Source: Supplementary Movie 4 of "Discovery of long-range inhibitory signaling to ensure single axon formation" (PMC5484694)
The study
The authors grow hippocampal neurons from embryonic day 15 mice, apply neurotrophins or drugs locally through a micropipette, and film signalling and growth to ask how a neuron with one long axon and several short minor neurites controls their growth.

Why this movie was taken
It tests the small GTPase RhoA. A neuron transfected at 3 to 4 days in culture expresses the FRET sensor Raichu-RhoA-CR. Neurotrophin-3 (NT-3) is applied locally to the axon terminal; a companion movie uses saline (PBS). Pseudocolour shows the mRuby2/Clover emission ratio, a surrogate for RhoA activity; no colour key is shown, but warmer colours probably mean a higher ratio. Single panel, widefield or confocal not stated. The printed clock runs from 00:00 to 05:03, read as min:s. The caption gives 20 s between frames, but this file has only 7 frames, about 50 s apart on average. No scale bar; the pipette position is not marked, and it is not stated whether 00:00 is the moment of application.

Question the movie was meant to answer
Does the RhoA sensor signal change after NT-3 is applied to the axon terminal, and if so, where and when?

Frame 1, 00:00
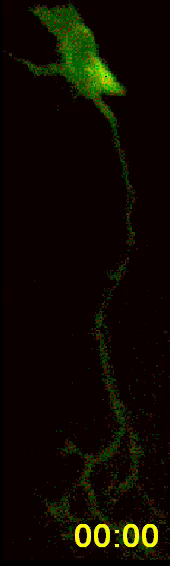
This young hippocampal neuron has already polarised: the soma carries at least one short minor neurite and sends out a single long axon, which ends in a spray of fine branches. RhoA cycles between a GTP-bound active form, loaded by GEFs, and a GDP-bound form, restored by GAPs. Active RhoA drives Rho-kinase and actomyosin contraction, which in many neurons restrains neurite outgrowth. Raichu-RhoA-CR registers the local GEF/GAP balance: when its RhoA moiety loads GTP, it folds onto a RhoA-binding domain and FRET from Clover to mRuby2 rises.

NT-3, acting mainly through TrkC, reaches only the axon terminal, so the experiment asks whether RhoA responds there, or also in the distant soma and minor neurites, which would require a signal to travel the axon's length.

For now RhoA activity looks fairly low throughout the neuron. Most of the soma, the minor neurite and the axon give a similar ratio, while a patch on the side of the soma near the axon base reads somewhat higher. That patch may be a real local pool of active RhoA, but cell thickness could contribute if brightness also encodes intensity. The thin axon and its branches are dim and speckled, so small differences there are unreliable. Whether NT-3 has already arrived is unknown, making this only a provisional baseline.

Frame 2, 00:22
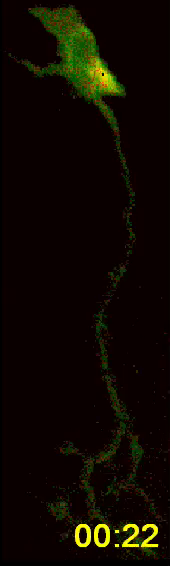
RhoA activity has started to rise through most of the soma, not only in one place. The pool near the axon base moves up by about a sixth of the displayed ratio range, while the rest of the cell body, including its far end, moves up by about a tenth. A change this broad suggests that RhoGEFs are beginning to outpace GAPs across the cell body, although one 22 s step could still include a shift in focus or detection. The region over the probable nucleus moves least.

The first stretch of axon and the minor neurite may be shifting the same way, but by no more than their speckle allows. The terminal branches are so dim that their speckle is close to a random mixture, so a modest RhoA response where NT-3 is delivered could not be seen. One branch looks thicker along a short stretch, perhaps cytoplasm or membrane moving within it. The minor neurite keeps its length, so there is no sign yet of RhoA-driven retraction.

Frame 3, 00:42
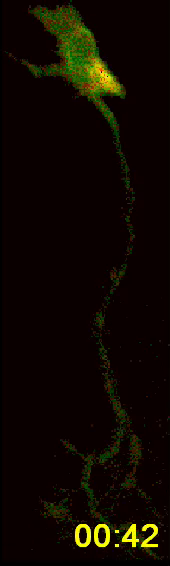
RhoA activation is now a sustained trend through the soma: over these 20 s the pool near the axon base and the rest of the cytoplasm climb by similar amounts, with a clear gain along the side of the soma bearing the minor neurite. GEF activity is therefore probably outpacing GAP activity through much of the cell body, with the corner pool highest because it started higher and rose more in the first step. The far end of the soma and the probable nucleus gain little this time. If NT-3 at the terminal is the cause, a signal must have covered the axon quickly. That would suit a propagating signal such as calcium better than motor-driven endosomes, but the application time is unknown, so no speed follows.

The axon shaft shows no resolvable travelling front of RhoA activity. At the terminal, a short side branch has swung and straightened, ordinary motility for fine processes, while the thickened branch reads slightly higher, within its speckle. The minor neurite now reads somewhat higher than at the start, though with few pixels to judge by. It has kept its length, so no contraction is evident yet.

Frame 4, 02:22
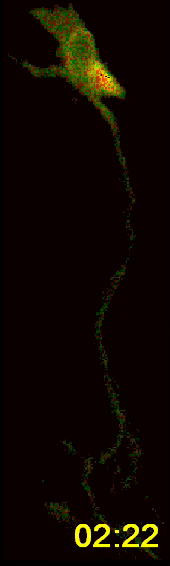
RhoA activity in the soma has climbed further and broadly: after another 100 s the pool near the axon base and the rest of the cytoplasm are each up by a similar step, and the region over the probable nucleus has risen too. Persistence argues against a brief fluctuation and fits GEF activity still exceeding GAP activity across the cell body. Any calcium signal from the terminal would have to be sustained or repeated, or to start GEF activation that outlasts it. The rise per unit time is slower than before, though the long gap could hide a peak. Uneven bleaching of Clover and mRuby2 could also drift the ratio, so the saline movie matters.

The first stretch of axon leaving the soma now reads higher than at the start, so the rise is not confined to the cell body. Farther out, the shaft and terminal branches still show no coherent rise. They look thinner and broken, most likely because their dim sensor signal is falling below threshold; true retraction is not established. The minor neurite holds its raised ratio and its length, so higher RhoA has not visibly shortened it.

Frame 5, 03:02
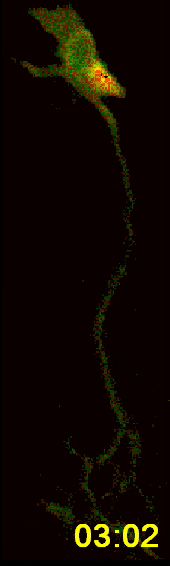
RhoA activity is now levelling off through most of the soma and gaining only in the pool near the axon base. Over these 40 s the core of the pool reads slightly higher, while the rest of the cytoplasm holds its raised level. GEF activity and GAP activity may be reaching a new balance there, with net loading of RhoA continuing only in the corner. The pool also brightens a little, so thickness or focus could contribute to this last gain. The few dark pixels inside it most likely mark clipped brightness rather than inactive RhoA or an off-scale ratio: similar pixels appear in the companion saline neuron at its brightest spot, where the ratio is low. A rounded region beside the pool, probably the nucleus, remains lower than the surrounding cytoplasm but well above its starting level. RhoA works mainly at membranes, so cytoplasm above and below the nucleus may supply part of that signal.

The terminal branches are again continuous where they looked broken, and the side branch rejoins its parent. The earlier thinning was therefore mostly lost signal, not retraction. Their mixed ratio still shows no trend, so RhoA activation at the NT-3 site remains undetected. The minor neurite has not visibly shortened.

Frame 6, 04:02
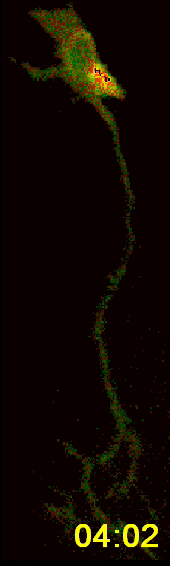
RhoA activity in the soma stays high but has stopped climbing clearly. The pool near the axon base reads about the same or slightly lower than a minute ago, and the rest of the cytoplasm is the same or slightly higher. A raised plateau means that GTP loading and hydrolysis are now roughly balanced at a higher level of active RhoA, rather than RhoA returning to its starting state. More core pixels in the pool have gone dark, probably because brightness is clipped there, so they are no evidence of a further rise.

The raised ratio in the minor neurite and the first stretch of axon is also steady. The terminal branches look fuller and the side branch straighter, with a more solid tip. Some swelling or membrane movement is possible, but isolated specks around the terminal have increased too, so a shift in focus or detection probably explains much of it. Their ratio remains mixed, with no clear RhoA response at the NT-3 site. The minor neurite keeps its length: a minute more of high RhoA has produced no visible retraction.

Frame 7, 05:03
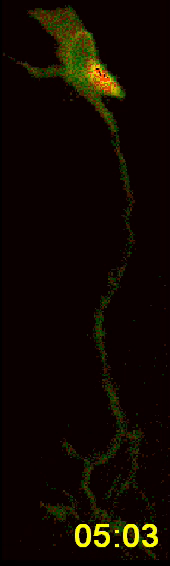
RhoA activity in the soma ends the movie on its raised plateau: over the last minute the pool beside the axon base is unchanged and the rest of the cytoplasm eases slightly. The probable nucleus stays lower than the cytoplasm around it, but everything in the soma remains well above its starting level. The dark core pixels have become fewer, and the high-ratio area of the corner has not widened. GEF and GAP activity therefore look balanced at a higher level of active RhoA, with no recovery to baseline five minutes into the recording.

The minor neurite has not retracted, although its own ratio is still raised. Its thin tip is detected slightly farther out, so Rho-kinase contraction is either not engaged there or too slow to shorten it within minutes. The terminal branches look sharper and sparser, with fewer stray specks, so their earlier fullness was mostly detection; their ratio remains mixed.

The movie therefore supports a RhoA rise through the whole soma, highest beside the axon base, that extends into the minor neurite and first stretch of axon, far from the NT-3 site. The farther axon and terminal show no resolvable response or wave. The companion saline neuron shows no such climb in its soma, which favours NT-3 as the cause, but each movie shows one cell and the application time remains unstated.

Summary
RhoA switches between a GTP-bound form, loaded by GEFs, and a GDP-bound form restored by GAPs. Active RhoA can engage Rho-kinase and actomyosin contraction, which in many neurons restrains neurite growth. Raichu-RhoA-CR reports the local balance. At 00:00 the polarised neuron has a mostly low ratio, with a modestly higher pool in the soma corner beside the axon base. The ratio then rises through the whole soma at 00:22, 00:42 and 02:22, fastest at first. From about 02:22 to 03:02 it levels off and stays raised to 05:03 without recovery. Over the movie the corner gains about a third of the displayed range, the rest of the cytoplasm about a quarter, and the region over the probable nucleus about a fifth. The minor neurite and the first stretch of axon rise as well. The farther axon and terminal show no coherent change; most apparent thinning and thickening there was detection. The minor neurite never clearly shortens. GEF activity probably outpaced GAP activity across the cell body for two to three minutes before a new balance, without evident contraction.

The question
Partly. The RhoA sensor ratio rises throughout the soma, is visible by 00:22, clear by 00:42, and sustained from 02:22 to 05:03. The minor neurite and axon base follow, less precisely measured. The terminal, where NT-3 is applied, shows no resolvable rise, but its dim speckle is close to a random mixture and could hide one. In the companion saline movie, seven frames of another neuron show no climb in the soma, which argues against routine bleaching or drift. That neuron sits at the bottom of the displayed range, so a small rise could be hidden, and its scaling may differ. The pattern fits long-range signalling from terminal to soma. It does not prove that NT-3 caused it, because the application time is unstated, no earlier baseline is shown, and each condition is one cell.

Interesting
1. The rise is cell-body-wide, with only a moderate excess beside the axon base. That corner is also the brightest part of the cell and brightens further, and the saline neuron has a bright spot in the same place with a low ratio. Thickness, focus or clipped pixels may therefore exaggerate the excess, though a GEF held there, perhaps near the Golgi or on microtubules, remains possible. Confidence is high in the broad rise, low in a special focus. Test with raw channels, a RhoA-insensitive sensor, and Golgi and GEF markers.

2. The minor neurite keeps its length although its own ratio rises. Contraction may simply act later: in the companion movie of Rho-kinase photoactivation in the soma, a minor neurite's thin tip is still present after 5 to 10 min and clearly shorter only by about 25 min, taking 5 s per frame. Confidence is high that there is no large retraction here, moderate that RhoA rises in the neurite, and low on why it does not shorten. Test with longer imaging, a myosin phosphorylation readout and Rho-kinase inhibition.

3. The soma responds far from the stimulus, so another messenger probably carries the signal. In the companion NT-3 calcium movie, a different neuron shows repeated brief calcium rises along the axon, soma and minor neurites, several within the first 40 s; the saline neuron shows only slow brightening. Flashes that brief, followed by a RhoA plateau, would need a step that outlasts calcium. The proposed cascade is CaMKI, then the RhoA activator GEF-H1, in the cell body (review from the neuronal polarity literature, PMC6491837). Confidence is moderate; neither movie shows calcium and RhoA in one cell. Test with simultaneous calcium and RhoA imaging, calcium blockade confined to the shaft, and GEF-H1 loss.

